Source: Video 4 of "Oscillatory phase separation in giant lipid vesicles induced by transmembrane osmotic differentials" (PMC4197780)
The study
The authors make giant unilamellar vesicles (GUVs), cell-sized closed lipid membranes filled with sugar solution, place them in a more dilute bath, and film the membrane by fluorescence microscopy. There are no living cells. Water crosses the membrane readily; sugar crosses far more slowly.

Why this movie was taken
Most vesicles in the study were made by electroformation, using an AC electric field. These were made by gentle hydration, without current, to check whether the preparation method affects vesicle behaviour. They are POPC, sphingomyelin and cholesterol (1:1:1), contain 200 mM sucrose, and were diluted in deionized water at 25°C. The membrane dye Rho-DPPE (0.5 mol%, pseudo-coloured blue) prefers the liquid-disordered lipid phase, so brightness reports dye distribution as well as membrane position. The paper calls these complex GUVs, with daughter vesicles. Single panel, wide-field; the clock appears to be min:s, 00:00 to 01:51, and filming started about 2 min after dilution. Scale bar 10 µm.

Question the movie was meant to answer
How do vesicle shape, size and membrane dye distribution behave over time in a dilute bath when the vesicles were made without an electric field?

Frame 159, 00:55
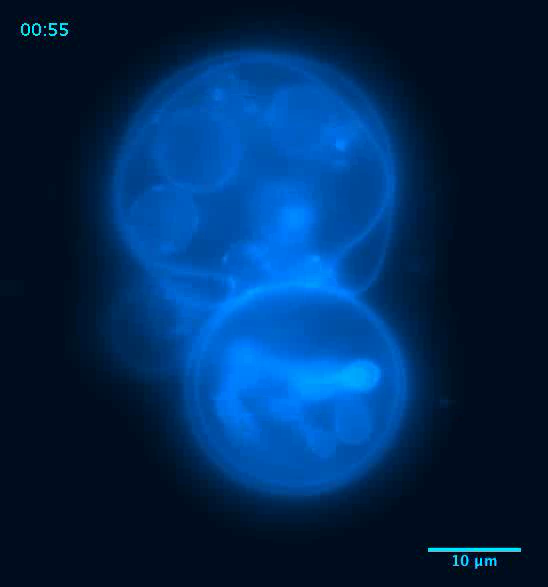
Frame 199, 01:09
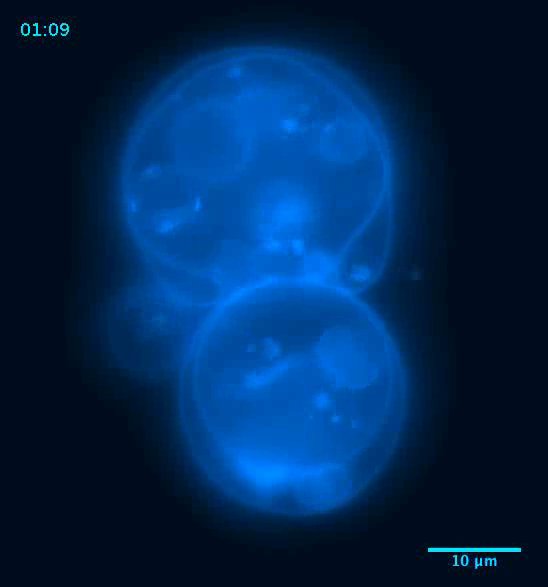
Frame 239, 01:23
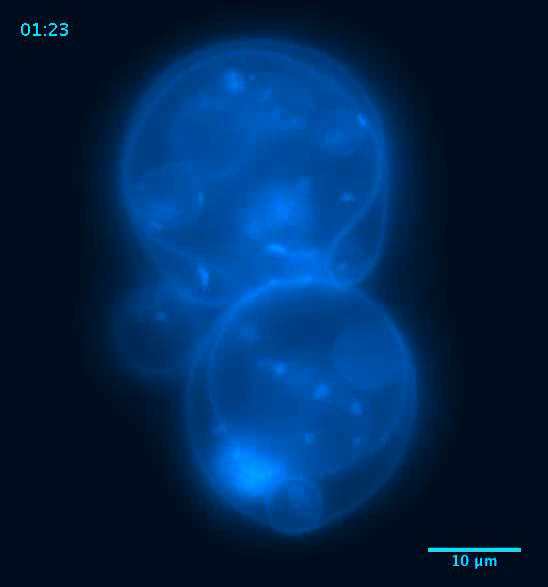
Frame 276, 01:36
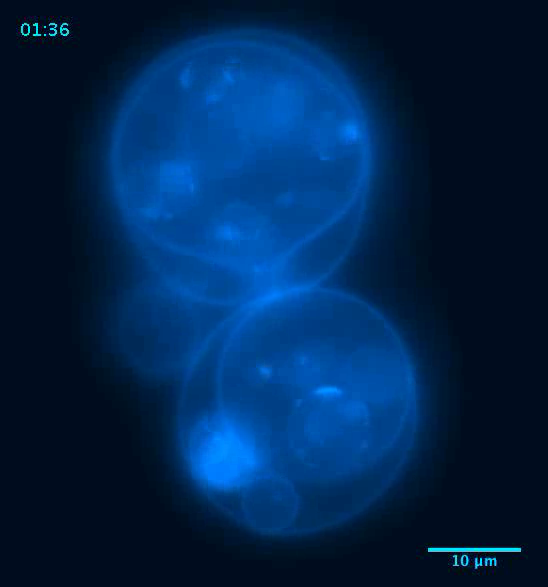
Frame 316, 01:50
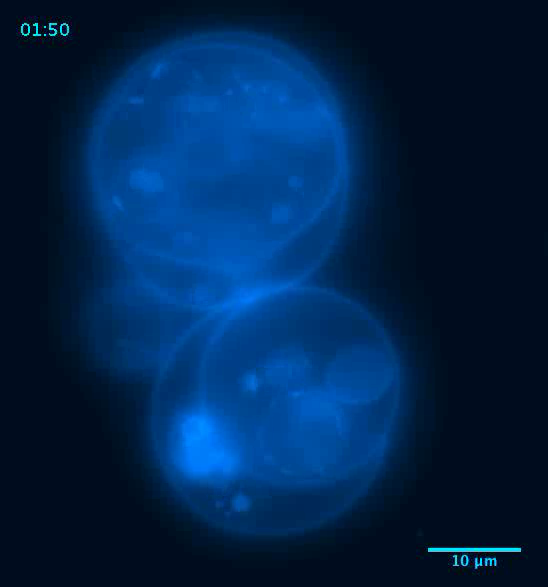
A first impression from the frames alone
The daughter's outer wall may be a pulled-out part of the mother's envelope, with membrane area moving from mother to daughter. Seen: the daughter has one resolved contour until about 00:53. A second, outer wall then parts from it and grows from about 22.3 to 27 µm, far more than elastic stretch allows. Over the wider period after 00:27 the mother narrows from 34 to 28 µm. From about 01:32 the outer walls of both bodies converge on the same junction, and both have an eccentric inner wall near it. Inference: the daughter may never have left the mother's outermost membrane. It may have pushed that membrane out as a sleeve, which then inflated as a second lobe fed by lipid and fluid from the mother through a neck. This would explain both the growth of one body and the narrowing of the other, and it competes with the open-cup reading. Spare lipid from the internal membrane mass is another possible source, and the mother's narrowing may be mostly rounding.

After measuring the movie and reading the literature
Expelled vesicle's wall splits; mother unlikely main source
In one filmed case, a lipid bubble pushed out of a larger one splits its wall into two and the outer wall grows by about 45% in area, but dye and size measurements do not support the idea that most of this membrane came from the larger bubble; where it did come from was not tested directly.

The deciding tests, a z-stack through the neck, bleaching of the outer wall and an outside dye, do not exist for this movie. What follows is one event, 1 of 1 daughter, seen in one plane.

A large inner vesicle squeezes out through an opening in a double-walled mother and by frame 50 sits beside her as a sphere. Its wall is a single contour of about 22 µm until about frame 150, then parts in two. The outer wall reaches about 26.5 µm, some 690 µm2 more, too much for elastic stretch. The first reader saw this correctly.

The proposed reason was a sleeve of the mother's envelope fed with her membrane. The tests that could be run lean against her being the main source, but none is decisive.

Dye: the daughter/mother ratio is 0.760 before the split, 0.802 during it and 0.720-0.785 after; full transfer predicts about 0.93-1.03 under assumed membrane totals. The brief rise, and a lasting 3-4% offset when the small left vesicle is included, leave room for roughly 100-200 µm2.

Size: about 60% of the mother's narrowing comes before the split and is mainly rounding. Her later area loss is 100-345 µm2, 15-50% of the gain.

Brightness during exit: a sleeve should make the outside part brighter. Summed over both sides the outside/inside ratio is 0.92-1.05 in five of five frames from 3 to 12, but the left side alone gives 1.1-1.5, the right 0.7-1.0, and the sum rises to 1.2-1.3 by frames 14-20. This is mixed evidence.

Junction: the mother's outer contour appears to curl in at the opening and later to form a smooth arc touching the daughter, but the neck is not resolved.

I favour, at about 0.55, a daughter that was layered from the start and peeled as fluid gathered between its walls. Before the split its wall is 1.8 times a mother wall early but only 1.2-1.3 later; afterwards the two dimmer walls sum to about 1.3-1.6. A bright internal body loses much of its signal around the split, but begins before it, half recovers, and may be affected by focus. The peeling is seen; the layers, the membrane source and the driver are inferred.

The source paper's figure of this movie stops at 22 s and the passages read do not mention the split. Its Video 8 has one expelled daughter, with one wall. Several figures made from other movies were not opened. Expulsion is known; only the wall splitting of an expelled daughter remains as new, in a single case.

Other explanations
(a) Sleeve of the mother's envelope supplying most of the new area through a neck: about 0.12. For: outer walls meet at one place; mother area falls 100-345 µm2 after the split; left-side brightness 1.1-1.5 outside/inside; brief dye-ratio rise at the split. Against: no sustained dye rise near 0.93-1.03, summed brightness about 1 early, 60% of narrowing before the split, area loss smaller than gain. The neck is unresolved, so continuity of the two outer walls is untested. (b) Mother stays an open cup around the opening until about frame 262: about 0.5 as a description of the mother, compatible with the best explanation; bright points lie where her walls meet at the rim, neck unresolved. (c) Second wall shown only by a focus change: about 0.07; split at 150-160 precedes the jumps and the walls diverge gradually. (d) Inner daughter wall leaks or bursts, putting sugar into the gap and driving the peel: about 0.4 as driver, compatible with the best explanation; inner retracts while outer advances, but no rupture was seen. (e) Both bodies contribute membrane in unknown shares: about 0.25; fits the modest mother loss and the small dye offset.

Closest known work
PMC4197780 (source; opened): expulsion of inner vesicles through a pore (Figure 6, Video 8, citing Moroz 1997 and Oglecka 2012), the nearest opened result. Same: a daughter leaves a mother in dilute bath. Left as new: the expelled daughter's wall splits in two and the outer wall gains about 45% area (n=1). PMC10859933 (opened, passages): osmotic stress cycles and area regulation in giant unilamellar vesicles; related stored-area theme, no daughter wall splitting found in the passages read. Title/abstract only: PMC6081385 (inward tubes), PMC11267425 (single/double-bilayer segments), PMC4021875 (oligovesicular vesicles). Moroz 1997 and Oglecka 2012 were not opened.

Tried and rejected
Automatic circle fits with an outermost-ridge rule failed on compression blocks and halo (frames 230-257); replaced by ellipse fits with inlier fractions. The first inside/outside brightness script gave 0.8-1.0 at frames 3-8 but 1.4-2.1 at 10-28 with a misplaced waist; repeated with fixed rows on both sides. A cap comparison in a check went from brighter inside to brighter outside as the inside part receded. Peak ranking by position picked noise; ranking by height was used. Dye ratio was tested with five boundaries, with and without the small left vesicle. Nine literature searches (35 and related) found no matching report; the index covers open papers only.

